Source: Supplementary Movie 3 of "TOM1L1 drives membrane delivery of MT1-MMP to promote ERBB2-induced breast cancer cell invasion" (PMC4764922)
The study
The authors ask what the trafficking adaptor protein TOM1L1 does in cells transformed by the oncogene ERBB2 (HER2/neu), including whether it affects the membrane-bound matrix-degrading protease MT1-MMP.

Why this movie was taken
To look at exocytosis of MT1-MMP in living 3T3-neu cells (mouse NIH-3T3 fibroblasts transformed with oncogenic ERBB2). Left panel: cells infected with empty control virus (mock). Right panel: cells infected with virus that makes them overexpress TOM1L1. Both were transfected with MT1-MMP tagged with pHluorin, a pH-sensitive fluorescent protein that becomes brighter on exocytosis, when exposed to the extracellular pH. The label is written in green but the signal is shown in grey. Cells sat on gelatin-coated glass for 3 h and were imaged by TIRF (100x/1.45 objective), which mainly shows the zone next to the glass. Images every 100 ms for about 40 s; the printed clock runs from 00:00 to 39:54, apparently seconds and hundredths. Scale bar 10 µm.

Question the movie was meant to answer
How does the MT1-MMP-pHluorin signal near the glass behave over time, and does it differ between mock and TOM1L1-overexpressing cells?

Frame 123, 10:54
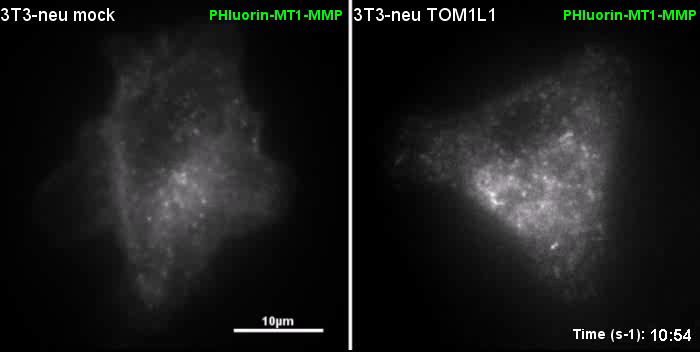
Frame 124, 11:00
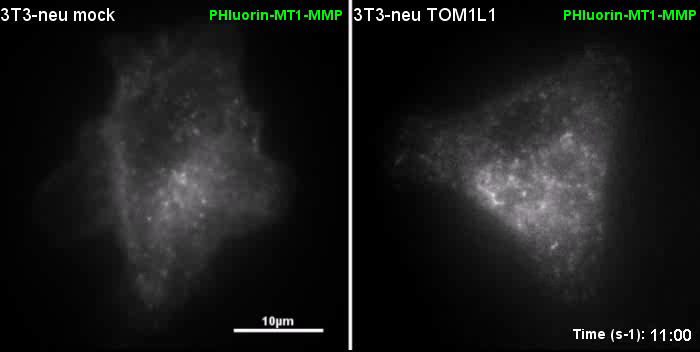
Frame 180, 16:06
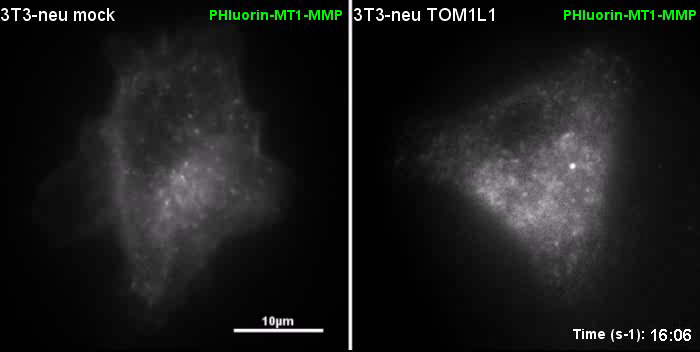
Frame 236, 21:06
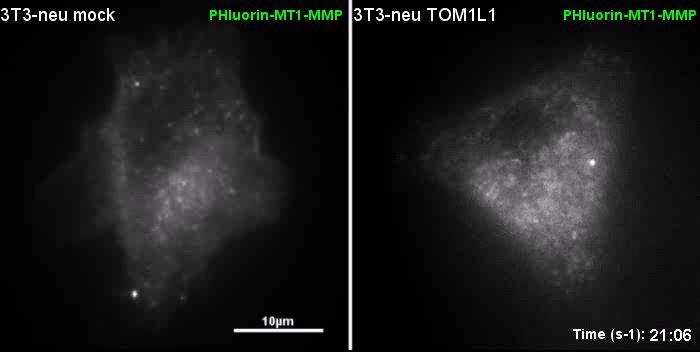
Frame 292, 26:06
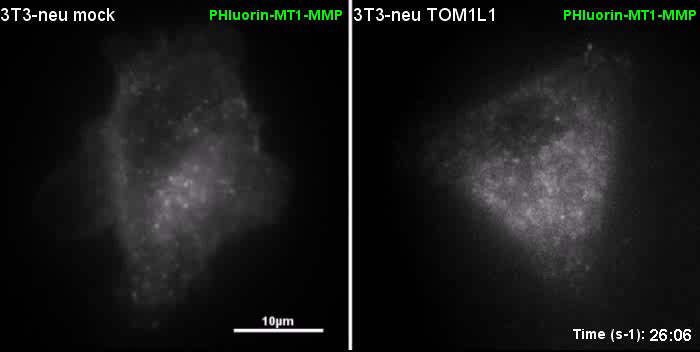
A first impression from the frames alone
A bright MT1-MMP-pHluorin carrier travels outward for about 8 s, stops at the margin and then dims. Seen: one compact spot appears near 14:30 and moves almost straight to the right margin at about 0.45 µm/s until about 22:48. It then holds position and loses most of its brightness by 23:54, leaving a faint residue at the same point. Established: pHluorin is quenched in acidic lumens, so a bright moving carrier is not expected from a reporter that lights only on exocytosis. Inference: some MT1-MMP may move in near-neutral carriers (biosynthetic, early recycling, or deacidified by TOM1L1 excess), probably on a microtubule. Alternatively, a vesicle that opened briefly may have resealed and moved on before re-acidifying. Such carriers would inflate flash counts if brightness alone is scored.

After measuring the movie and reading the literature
A glowing protease spot runs to cell edge
In one cell making extra TOM1L1, one bright spot of the protease MT1-MMP moved almost straight for about 5 µm to the cell edge, stopped and faded without spreading, so a reporter meant to light up on release was already lit during transport.

What is missing comes first. Whether the spot was inside the cell or on its surface, what its pH was, and what moved it need acid and ammonium pulses, a pH-insensitive tag and a microtubule label. None exists for this movie, so mechanism is untested. The count is one run in one of two 3T3-neu cells.

The run itself is solid. MT1-MMP-pHluorin is used here as an exocytosis light. In the TOM1L1 cell one bright spot appears at frame 162, travels 4.9 µm outward in about 8.8 s and stops about 0.45 µm inside the cell edge. It starts at 1.3 µm/s, then keeps 0.44 µm/s for six seconds with only 0.04 µm scatter. Drift is about 0.1 µm and the kymograph is continuous. It then fades with a time constant of 1.4 s without widening, against 77 s for bleaching. The display is clipped during most of the run.

I compared it with 14 evaluable stationary flashes in the same movie. None moves more than 0.22 µm while bright. But the carrier's rise, two to three frames, overlaps theirs, and no signal is found upstream beforehand. This weakens my first argument against a vesicle that opened briefly and resealed, which I raise to about 22%. Its fade rate also lies within the flash range, so the end does not show fusion. What remains is steady, directed motion of a bright spot that was moving as soon as it could be detected. An internal, motor-driven carrier with incompletely quenched pHluorin is the best reading, at about 50%. Neutral and heavily loaded acidic carriers cannot be separated.

No link to TOM1L1 is shown. Weak directed tracks occur in both panels; in the TOM1L1 panel they are only partly above shuffled controls. In the SKBR3 movie, two bright spots stay within 0.75 µm over 31 frames, without a directed run; sampling is ten times slower.

The paper contains the event without describing it. Supplementary Fig. 8b shows an unmarked streak, and the legend speaks only of flashes. Fig. 6 reports mCherry-MT1-MMP transport of similar speed and range; Fig. 5 has no pHluorin data. The nearest paper opened, PMC3423385, found movement before fusion rare, 4 against 170, with pHluorin rising at fusion. New is one MT1-MMP-pHluorin spot bright while travelling. Its practical value is narrow: in this movie, brightness alone does not identify an exocytic flash; a stationarity test would exclude this run.

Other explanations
1) Open-and-reseal vesicle (kiss-and-run) or fresh endocytic vesicle carried off before re-acidifying: ~22%, raised after a check. For: abrupt onset from nothing; neutral lumen expected. Against: no stationary bright phase before motion is seen at 0.1 s; lasting ~9 s bright. Untested without an acid pulse.
2) Surface-exposed cluster or extracellular particle moved along the cell: ~15%. For: surface pHluorin would be bright. Against: steady outward motion in two speeds and a sudden stop; 14 of 14 evaluable flashes do not travel. Untested.
3) Autofluorescent or acid-resistant cargo: ~10%. For: one channel only. Against: fast fade after arrival, far faster than bleaching. Untested.
4) Drift, duplicates, splice, compression or successive flashes: <3%. Against: continuous kymograph, ~1 px drift, and the same streak in the authors' own maximum projection.

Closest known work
Nearest: PMC3423385 (opened), mCherry-IRAP-pHluorin by TIRF in adipocytes: 4 fusions preceded by ~1 µm linear movement, 170 without. Same: lateral run near the glass. Differs: movement is seen by mCherry, and pHluorin rises at fusion. Left as new: an MT1-MMP-pHluorin spot bright during a 4.9 µm run.
PMC9355896 (opened): KIF3A/KIF13A carry MT1-RFP vesicles to the cell edge; same cargo and direction, no pH readout.
PMC6599030 (opened): pHluorin-MT1-MMP flashes in RPE1, scored as dots that appear and disappear within a few frames; no moving carrier in passages read.
PMC5839777 (opened): 70-90% of CD63-pHluorin is in acidic vesicles, so a non-acidic share is known for another cargo.
PMC7190671 (opened): lack of a pH-insensitive tag prevents following carriers before fusion.
PMC4256261, PMC4452347 (opened): no match in passages read.
That biosynthetic and some recycling carriers are only mildly acidic is general knowledge, not tested in a paper opened here.

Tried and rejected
Rejected: duplicate frames, drift, successive spots, bleaching as cause of the fade, lateral spread at the stop.
Came out against my first reading: a slow ramp as evidence against a flash - the carrier's rise (2-3 frames) overlaps the flashes (1-3), and no upstream signal precedes it.
No support: mock versus TOM1L1 difference in directed tracks. Low threshold 4 mock (0 shuffled) against 8 TOM1L1 (4 shuffled); high threshold 3 (1) against 3 (1). The bright run itself is counted among these. No repeat in SKBR3. A faint second moving streak at ~7-9 s was not resolved. My first report said the SKBR3 spots shift only a few pixels; a check gives up to 11 px.

